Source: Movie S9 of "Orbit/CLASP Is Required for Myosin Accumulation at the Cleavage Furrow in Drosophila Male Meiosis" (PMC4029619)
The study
The authors film living Drosophila primary spermatocytes from adult testes, spread under mineral oil, as they go through meiosis I. They follow tagged cytoskeletal and contractile ring proteins and use drugs, mutants and RNAi to test what each protein's localization depends on.

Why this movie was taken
It is one of a set testing whether the localization of Orbit, the fly version of the microtubule plus-end protein CLASP, depends on contractile ring components. Here the spermatocytes express double-stranded RNA against anillin, a contractile ring scaffold protein that binds F-actin and myosin II. The single grey channel is GFP-Orbit; microtubules and membranes are not labelled. Images come from a fluorescence microscope with a CCD camera; the general methods give one image every 30 s. No clock or scale bar is visible in the first and last frames, and some movie frames are repeats. More than one cell may be in view.

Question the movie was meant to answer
Where is Orbit during meiosis I in a spermatocyte depleted of anillin, and does its distribution change over time?

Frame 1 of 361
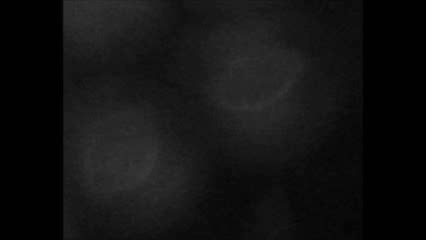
Drosophila primary spermatocytes are large cells that divide by building a bipolar spindle inside a layered membrane envelope, then cleaving between the separating chromosomes. In normal spermatocytes, microtubules running along the outside of the spindle reach the equatorial cortex, and an actin-myosin II ring assembles and constricts there. Orbit/CLASP binds near microtubule plus ends and stabilises them, so it could link these microtubules to the cortex. Anillin normally holds F-actin and myosin II together at the ring. Depleting it asks whether Orbit needs this scaffold to gather at the midzone and equator, or whether microtubules can bring it there on their own.

At the start, the cells have not concentrated GFP-Orbit into any equatorial band or ring, and neither of the two clearest cells shows a furrow. In the more isolated one, Orbit traces a thin, uneven oval or lens-shaped rim inside a cytoplasmic haze, strongest along one flank. Its lower neighbour holds a somewhat brighter pool with a rounder rim, also stronger on one side. The rims are probably the nuclear or spindle envelope, or microtubules lying against it: GFP-Orbit marks smooth rings around undivided nuclei and a lens around the spindle in Pebble-depleted spermatocytes from the same study, and the lateral envelope is known to persist through meiosis I (PMC5957430). The lens would then suggest a cell shaping its spindle, and both cells are probably before anaphase, but without labelled chromosomes that staging is tentative.

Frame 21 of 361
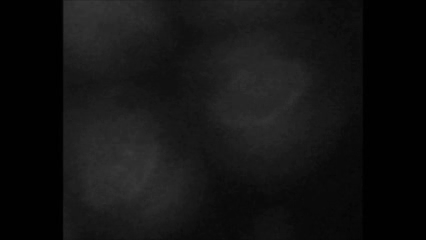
The spermatocytes still hold Orbit in its early arrangement, with no equatorial band and no furrow. In the clearest cell, Orbit keeps the same oval outline, heaviest along the same side. That persistence suggests the rim belongs to a stable structure, such as the nuclear or spindle envelope or the microtubules lying against it, rather than a brief cluster of growing plus ends.

The rim becomes softer, and faint patchy signal shows inside the oval. The neighbouring cell likewise shows a few weak bright patches within its pool, beside a blurred curved edge. Orbit may be starting to associate with internal spindle microtubules or kinetochores, where CLASPs are known to bind in other dividing cells. However, all the cells shift together as the rim blurs, so a change in focal plane could explain this equally well. Nothing yet shows that either cell has entered anaphase, so this interval cannot test whether Orbit needs anillin at the equator.

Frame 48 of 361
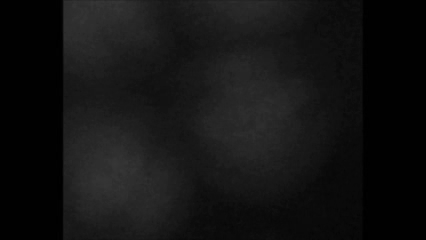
Both spermatocytes lose most of the outlined Orbit pattern and now hold GFP-Orbit mainly as a broad, soft pool, still without an equatorial band or furrow. The outline fades rather than vanishing in the clearest cell: patchy stretches of its heavier flank still follow the same oval course as the cell drifts, and the pool keeps the tapered end of a lens. The neighbour's rounder rim is lost sooner, leaving weak spots within its pool.

The tapered, persisting outline fits an envelope enclosing a spindle, with its long axis along the oval. Orbit may also be starting to bind spindle microtubules, kinetochores or centrosomes, but the spots inside the pools are too faint to identify. Both cells soften and shift together, so a change of focus probably explains much of the fading, and it need not mean that Orbit has left the envelope.

Neither cell shows signs of anaphase, so the missing band does not yet show that Orbit needs anillin.

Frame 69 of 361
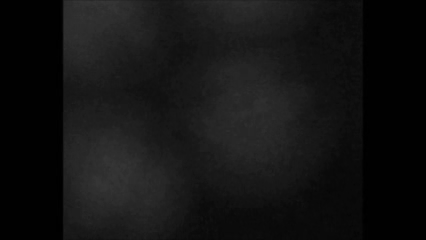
The spermatocytes do not clearly redistribute Orbit over this interval. Each keeps GFP-Orbit as a broad, soft pool with no resolved spindle, equatorial band or furrow. In the more isolated cell only traces of the earlier oval outline remain, and the pool looks faintly mottled. The patches are no stronger than the grain elsewhere in the pool, so they cannot be read as kinetochores, spindle poles or growing plus ends.

The lasting haze fits Orbit that is mostly soluble in the cytoplasm, but Orbit bound to a spindle lying out of focus would look much the same. With every cell in view equally blurred, the further fading of the rim still cannot be taken as Orbit leaving the envelope.

Both cells remain rounded, with no sign of elongation or cleavage, so they are probably still before late anaphase. The role of anillin is therefore still untested: the midzone and equatorial cortex where Orbit might gather have not become recognisable.

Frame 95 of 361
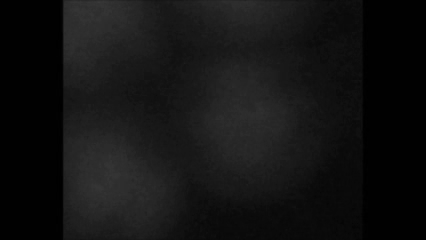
The spermatocytes still hold GFP-Orbit as a diffuse pool, and none has gathered it into a rim, spindle, equatorial band or ring. The isolated cell's pool looks slightly more compact, and a faint brighter patch near its middle comes and goes. Neither change is clearly stronger than the frame-to-frame flicker, and the cells shift slightly together, so neither shows Orbit loading onto microtubules.

Neither of the two main cells elongates or furrows. A long wait before anaphase would not be surprising, because spermatocytes normally spend tens of minutes assembling a spindle and attaching chromosomes in meiosis I. These cells are probably still in that period, but a stalled cell would look the same, and repeated images make the elapsed time uncertain. With the focus still soft, a spindle carrying Orbit could also go unseen. The missing equatorial Orbit therefore cannot yet be blamed on anillin depletion.

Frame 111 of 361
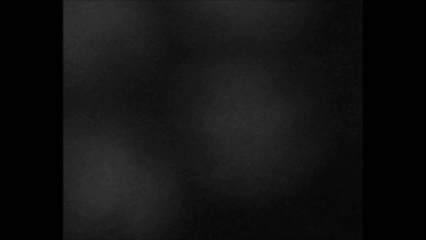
The spermatocytes do not visibly move Orbit over this interval. Each main cell keeps GFP-Orbit as a diffuse, rounded pool, with no spindle, equatorial band or furrow. The slight compaction I noted in the isolated cell has not continued. Its pool is now, if anything, smoother, and the faint central patch has faded, so that patch was probably not Orbit building up on a spindle or kinetochores.

The neighbour's pool looks a little more concentrated on one side, but this is a small change alongside a slight shift of the blurred cells, and it does not form a pole or band. Orbit exchanging between the cytoplasm and microtubule ends could leave this picture unchanged even while a spindle assembles out of focus. The cells are still probably before late anaphase, so this interval says nothing about whether Orbit needs anillin at the equator.

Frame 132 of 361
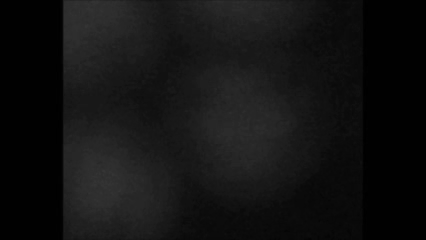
The spermatocytes still show no visible redistribution of Orbit. Both main cells keep GFP-Orbit as a diffuse pool, and neither forms a spindle outline, midzone band, equatorial ring or furrow. The isolated cell's pool spreads slightly and evens out, while the neighbour's mildly lopsided pool becomes rounder, so that asymmetry was probably not Orbit gathering at a spindle pole. These small changes come as the blurred cells shift together, which points to movement of the preparation or a focus change rather than Orbit moving inside each cell.

Neither cell lengthens along an axis, as would be expected once an anaphase spindle elongates. They are probably still before late anaphase, although a stalled cell, or a spindle hidden by the poor focus, remains possible. Whether Orbit can reach the midzone and equatorial cortex without normal anillin levels is still untested.

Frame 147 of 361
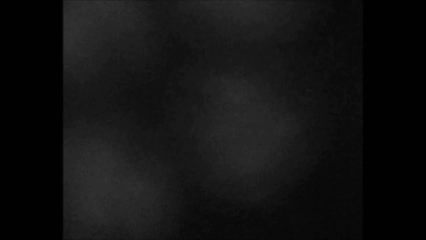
The spermatocytes still keep most GFP-Orbit in diffuse pools, with no midzone band, equatorial ring or furrow. The main change is in the isolated cell, where a patch of Orbit at the side of the pool nearest the upper neighbours becomes slightly more distinct. The oval outline seen early on ran roughly at right angles to the direction of this patch, so if that oval enclosed the spindle, the patch lies on the spindle's flank rather than at a pole. Microtubules running along the outside of the spindle would be a likely place for Orbit there. However, the envelope or a patch of cytoplasm coming into focus could look similar, the cell may have turned since, and no matching patch is clear on the opposite flank.

The lower neighbour's pool also broadens and gains a faint lobe on the side facing the isolated cell, as the blurred cells shift, so a small tilt or focus change could contribute to both effects. Neither cell clearly elongates as in anaphase, and anillin's role at the equator remains untested.

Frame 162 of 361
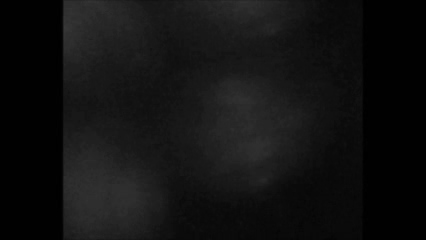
The isolated spermatocyte now shows GFP-Orbit resolved into separate concentrations on opposite sides of its pool. The patch facing the upper neighbours persists, a slightly stronger one appears opposite it, and a small compact spot lies beyond the second, near the cell edge. All three fall roughly on one line across the long axis of the earlier oval. That places the pair on the two flanks of the probable spindle, not at its poles, as expected for peripheral microtubule bundles cut on both sides of the cell's middle. In myosin-depleted spermatocytes from the same study, GFP-Orbit shows this layout: bundles flanking the spindle, with a compact spot at the cell edge near mid-spindle. The outlying spot could therefore be Orbit at the future equatorial cortex, although a centrosome or a ring canal between sister spermatocytes is not excluded.

The features appear abruptly, as an upper neighbour gains a spot near its own margin, the lower neighbour concentrates a patch, and all the cells shift. A focus change probably revealed some Orbit already there, but sister cells reaching anaphase together is also possible. No continuous band or furrow is visible, so anillin's role is not yet tested.

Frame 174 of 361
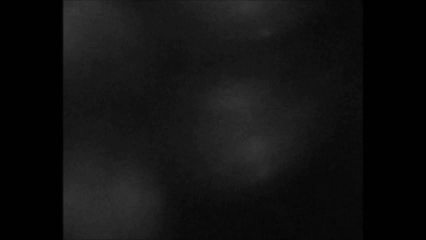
The isolated spermatocyte keeps GFP-Orbit in two concentrations across its middle, which strengthens the case for a real paired structure, probably microtubule bundles on the two flanks of the spindle. The patch farther from the upper neighbours becomes more compact, while its partner stays broad, and the two lie slightly closer together. The small outlying spot dims a little but remains, now nearer to the compact patch. Bundles drawing together, with Orbit between them and the cell edge, would look like this as peripheral microtubules contact the equatorial cortex in anaphase, although tilt could also bring the features closer.

The upper neighbour's spot sharpens near its own margin, with a broader patch deeper in that cell, and the lower neighbour's patch also becomes more distinct as it drifts toward the edge of the field. Similar changes in three cells suggest sister spermatocytes going through the same stage, which fits the known synchrony within a cyst (PMC8870657), but a shared focus change could contribute.

Orbit still forms no band between the patches and no furrow appears, so this does not show whether Orbit needs anillin.

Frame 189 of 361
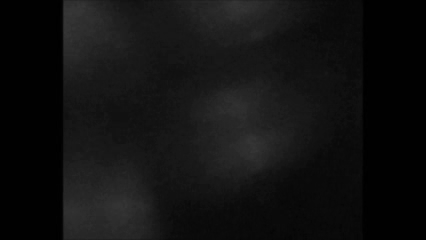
The isolated spermatocyte draws its GFP-Orbit pair a little closer together, still with no continuous band between them. The patch farther from the upper neighbours remains the more compact and now stretches toward the cell edge, apparently taking in the outlying spot, which no longer stands apart. This brings the bundle and the probable cortical Orbit into one line across the cell, as expected if peripheral microtubules are being gathered at the equator. Tilt could also merge the two in projection.

The pair's spacing says nothing about pole separation, because the patches probably lie on the flanks of the spindle rather than at its ends. Whether the spindle has begun to elongate therefore cannot be judged from Orbit alone.

The upper neighbour's marginal spot dims slightly, while the lower neighbour's patch stays distinct as it moves toward the edge of the field. Neither main cell shows a definite furrow, so the missing continuous band cannot be attributed to anillin loss.

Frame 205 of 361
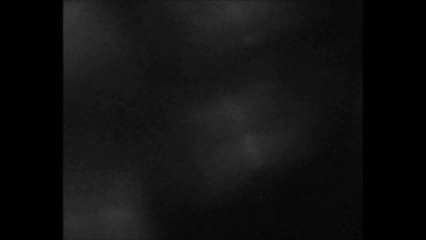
The isolated spermatocyte draws its two GFP-Orbit concentrations into narrower streaks that point toward each other across its middle. The stronger one narrows to a little over half its earlier width, and the gap shrinks slightly again. The pair holds steady for most of the interval and then changes in one step, as the neighbouring cells also shift, so a change in depth or tilt may contribute.

Narrowing along the division axis is what would be expected as Orbit concentrates where microtubules from the two poles overlap, or in an equatorial band or ring cut on both sides. The haze spreads to either side of the streaks, as if they lie near the division plane, but no definite furrow is visible. In the study's control spermatocyte, Orbit likewise forms two unequal concentrations across the equator as the furrow starts.

If these streaks lie at the equator, Orbit can gather there despite anillin RNAi. Without tubulin or chromosome markers that remains probable rather than shown, and some anillin may remain.

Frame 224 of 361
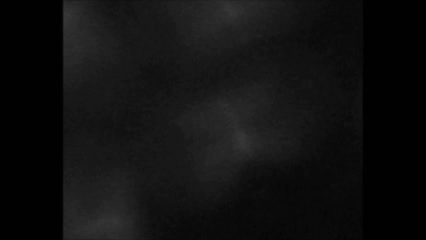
The isolated spermatocyte now appears to be starting cleavage, with GFP-Orbit concentrated at the division plane. The cell margin farther from the upper neighbours bends inward into a shallow notch, leaving a lobe of cytoplasm on either side. The stronger Orbit streak lies just inside this notch, while a faint line links it to the weaker streak across the cell. The pair holds steady at first, then changes in one step, so repeated images may hide a gradual ingression.

This favours an equatorial Orbit band or ring seen edge-on, or midzone microtubules drawn together by the furrow. In other work on spermatocytes, peripheral and interior microtubules merge into one central spindle as the furrow ingresses (PMC8870657). A focus change could contribute, since the neighbours shift too, but blur alone would not readily indent one margin beside the streak. The upper neighbour's marginal spot fades into its haze.

Orbit therefore probably reaches the equator despite anillin RNAi. Residual anillin may be supporting it. Furrow initiation is a weak test of the depletion, because anillin mutant spermatocytes are reported to fail in holding Rho1, F-actin and myosin II late in cytokinesis (PMC8870657).

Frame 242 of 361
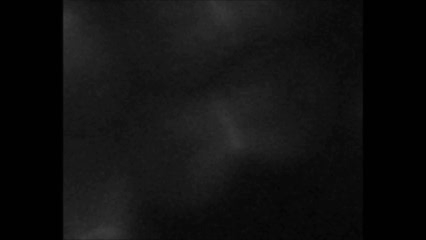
The isolated spermatocyte continues cleavage, and GFP-Orbit now forms a nearly continuous band across the division plane. The weaker inner streak and the faint link strengthen relative to the patch beside the notch, joining into one oblique line. The band appears in a single step between successive images, so a focus change could help to reveal it. However, the notch deepens in the same step, and the half of the cell away from the lower neighbour reaches farther from the band, by about a tenth. A cell lengthening along its spindle axis as it furrows would explain these together.

A line across the cell fits a contractile ring seen edge-on, or Orbit on midzone microtubules being gathered by the furrow; without tubulin or myosin markers I cannot separate them. In the study's control, Orbit also spans the furrow between two myosin foci at the cortex.

The opposite margin shows no equally clear notch, so ingression looks one-sided, though blur could hide a second furrow. The band makes equatorial Orbit despite anillin RNAi more convincing, with residual anillin still possible. The upper neighbour keeps a broad Orbit patch with no resolved streak, so its stage is unclear.

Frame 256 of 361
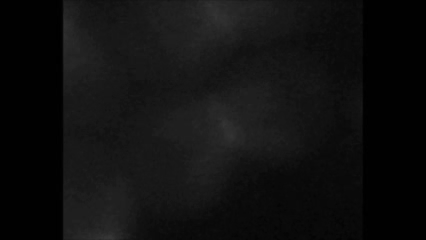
The isolated spermatocyte begins to shorten its equatorial GFP-Orbit band, as expected if a ring is constricting or the furrow is gathering midzone microtubules into a tighter bundle. The band loses roughly a seventh of its length. Its brightest part draws a little farther from the notched margin, while the inner part, toward the upper neighbours, dims but can still be followed. The change comes in one step and then persists.

Cytoplasmic lobes still flank the band, and they remain broadly joined in this view, so cleavage is not complete. The dimmer inner part may have tilted slightly out of focus, so the small loss of length is only modest evidence of constriction. The upper neighbour's broad Orbit signal starts to concentrate near its middle, without yet forming a clear streak.

If this is ingression, the anillin RNAi cell can both hold Orbit at its equator and begin narrowing there, perhaps helped by residual anillin.

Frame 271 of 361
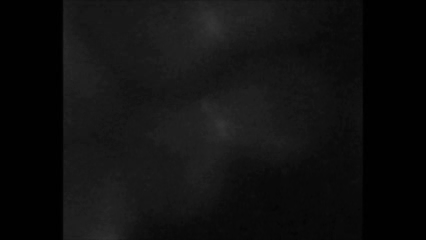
The isolated spermatocyte still holds GFP-Orbit across its division plane while its cleavage shape becomes clearer. The compact outer part of the band remains behind the notch, and the fainter segment in line with it, near the margin facing the upper neighbours, becomes more distinct. The whole span is slightly shorter than before, and the cell outline dips a little where the faint segment meets that margin.

The dip hints that the furrow acts from both sides, with Orbit lying along the ring or on microtubules reaching it. The lobe beside the original notch bulges more and extends farther from the band, which fits continued elongation and furrowing, but the lobes remain broadly joined.

The upper neighbour now gathers its Orbit into a short oblique streak, roughly parallel to the first cell's band. This is possibly another equatorial band, though no furrow identifies it. Equatorial Orbit thus persists despite anillin RNAi; residual anillin and completion of cleavage remain unresolved.

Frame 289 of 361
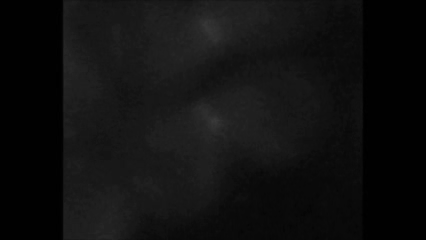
The isolated spermatocyte keeps GFP-Orbit across its division plane and draws it into a somewhat shorter, tighter arrangement. The outer streak rounds up into a brighter, compact focus farther from the notched margin, while the fainter segment near the opposite margin broadens and joins it more closely. Both parts stay visible, so the shortening is unlikely to be just one end leaving focus. The band also turns by roughly 15 degrees as the cells drift, so tilt may still contribute. The change comes in one step and then holds.

A constricting ring carrying Orbit, or midzone microtubules gathered by the furrow, could produce this. The rounded lobe again extends slightly farther from the band, but the lobes remain broadly connected, so cleavage is incomplete.

The upper neighbour's Orbit becomes a better-defined oblique streak, possibly another equatorial band, but still without a clear furrow. Orbit's persistence in the furrowing cell suggests that full anillin levels are not needed to retain it there; how much anillin remains is unknown.

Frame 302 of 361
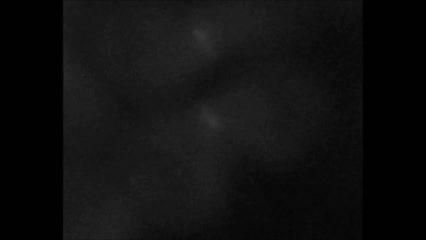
The isolated spermatocyte consolidates its equatorial GFP-Orbit into a single short streak. The rounded focus and the broader segment toward the upper neighbours, still distinguishable before, now form one oblique bar, only slightly shorter than before. This happens in one step late in the interval. The margin facing the upper neighbours comes closer to the bar, while the notch on the other side keeps its distance, so the far side now seems to be moving in as well. A constricting ring seen edge-on or midzone microtubules bundled by the furrow would look like this, although tilt could contribute. Cytoplasmic haze still flanks the bar and fills the space between it and the notch, so cleavage is not shown to be complete.

The upper neighbour's Orbit extends into a longer, nearly parallel streak that reaches toward its facing margin, as that cell drifts closer. This supports an equatorial band in a second cell, but without a clear furrow its stage stays uncertain. Orbit still persists at the equator despite anillin RNAi, with residual anillin possible.

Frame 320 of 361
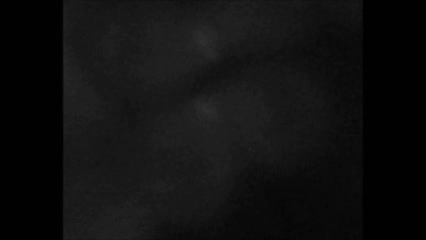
The isolated spermatocyte keeps its equatorial GFP-Orbit, but weaker and shorter: the bar loses about a third of its contrast and becomes a softer patch close to the margin facing the upper neighbours. The upper neighbour's streak also dims but still reaches its facing margin. The cytoplasmic haze hardly changes, so bleaching alone does not explain the loss; a focus change shared by both cells, or Orbit leaving a late ring or disassembling midzone microtubules, could.

The Orbit patch now lies farther from the notch, yet the notch stays about as deep, so the furrow does not visibly regress. One-sided closure carrying the ring toward the far margin could produce this, with the haze between patch and notch coming from lobes that overlap in depth. Equally, the lobes may still be joined there, with Orbit pulling away from a furrow that has stopped deepening. In other work, anillin-depleted spermatocytes lose stable myosin at the furrow (PMC8870657), which makes a weakened late ring plausible, but neither myosin nor membrane is labelled here.

Orbit's equatorial gathering still stands, but whether it is retained normally becomes less certain.

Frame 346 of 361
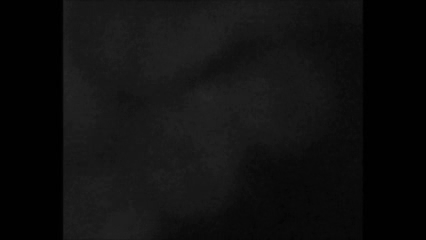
The isolated spermatocyte and its upper neighbour both lose most of their remaining GFP-Orbit concentration. Each patch is still clear, though weaker, midway through the interval. By its end the upper neighbour's streak is nearly gone, while the isolated cell keeps a small, faint focus at the same site, just inside the margin facing that neighbour. Because the surrounding haze dims much less, bleaching alone is a poor explanation. Orbit may be dispersing as late midzone microtubules or the ring come apart, leaving a small remnant. Contractile rings in these cells normally mature into ring canals, where Orbit is known to reside (PMC8870657), so the focus could be an early ring canal, but it is too faint to identify. Sister spermatocytes normally divide nearly in step, so a joint loss could be biological, but both structures may also have left focus as the cells drift together.

The recess beside the isolated cell remains and looks more sharply angled, so there is no sign of the furrow relaxing. However, cytoplasmic haze still joins the flanking lobes, so completed cleavage is not shown. Anillin RNAi therefore did not prevent the earlier, probable equatorial gathering of Orbit, and this late loss cannot be attributed to it.

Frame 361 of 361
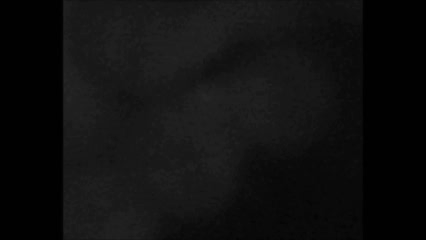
The spermatocytes show no further change, because the last frames repeat the previous image; they cannot show whether Orbit has settled. GFP-Orbit is mostly diffuse haze in the isolated cell and its neighbours, with one faint focus left at the former band, beside the margin facing the upper neighbour. The recess keeps its place and haze still joins the lobes, so completed cleavage is not shown. A dispersing midzone or ring with a small remnant would look like this, as would a larger structure out of focus.

Over the whole movie, Orbit goes from a rim around the probable spindle, through a diffuse pool, to paired concentrations on the spindle's flanks. These join into a probable equatorial band that shortens during furrowing and then mostly fades. That suggests Orbit can gather near the equator despite anillin RNAi, in an order resembling the study's control, where it also goes from paired concentrations to a bar across the furrow. In that control the Orbit bar is still bright, between well-separated lobes, when its movie ends. The movie does not show whether Orbit sits on the cortical ring or only on midzone microtubules, so anillin could still be needed to anchor it. How much anillin remains is open.

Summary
Drosophila spermatocytes divide when spindle microtubules position an actin-myosin ring at the equator. Orbit/CLASP stabilises microtubule plus ends and may link them to that ring. I time events by frame because the movie holds only about 23 different images, each repeated for about 15 frames, and their true spacing is not shown.

At frame 1, Orbit outlines an oval in the isolated cell and a rounder rim in its neighbour, probably the nuclear or spindle envelope. The isolated cell's outline fades by about frames 64-80, and Orbit looks diffuse until about frame 142, although poor focus could hide a spindle. By frame 162 two concentrations lie on opposite flanks of the probable spindle, with a small spot near the cell edge in line with them. They draw together, narrow into facing streaks by frame 205, and a notch forms beside them by frame 224. Orbit spans the division plane by frame 242. From frames 242 to 320 this band shortens to about half its length, while the half of the cell that can be measured extends farther from it until about frame 289. The Orbit signal weakens by frame 320 and is mostly gone by frame 346, leaving a faint focus. The recess remains, but completed cleavage is not shown.

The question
The movie answers this partly. In the anillin RNAi spermatocyte, Orbit does change distribution: from an envelope-like rim (frame 1), through a diffuse pool (frame 111) and paired concentrations across the cell's middle (frames 162-205), to a probable equatorial band during furrowing (frames 224-302), then to mostly diffuse signal with a faint remnant (frames 346-361). The order resembles the study's control, where Orbit also forms two unequal concentrations and then a bar across the furrow. Normal anillin levels therefore seem unnecessary for Orbit to gather near the equator. The movie cannot separate the cortical ring from midzone microtubules, so anillin might still anchor Orbit at the cortex or help to hold it late. Focus changes and unmeasured residual anillin also limit the answer, especially for the final loss.

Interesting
1. The paired Orbit concentrations at frames 162-189 already lie along the later division plane, at right angles to the early oval, with a spot near the cell edge on the same line. They may be peripheral microtubule bundles meeting the future furrow cortex before a furrow is visible. A myosin-depleted spermatocyte in the same study shows a similar layout. Confidence is moderate. Z-stacks with tagged tubulin and myosin light chain could test this.

2. The furrow looks mainly one-sided, with a strong notch on one margin and a weaker approach of the other at frames 271-302, and the Orbit bar ends beside the un-notched margin. Uneven ring anchoring could do this, but it need not come from anillin loss: in the worm zygote anillin promotes one-sided furrowing (PMC12013513). Blur and overlapping lobes could exaggerate it. Confidence is low. Membrane-labelled control and RNAi cells should be compared, with anillin levels measured.

3. The upper neighbour forms a nearly parallel Orbit streak from frame 271, the lower neighbour concentrates a patch from about frame 162, and the isolated and upper cells lose their Orbit signal together by frame 346. Sister spermatocytes in a cyst divide in near synchrony, but a common focus change could mimic this. Confidence is low to moderate. Volume imaging with chromosome and ring canal markers would test connection and synchrony.

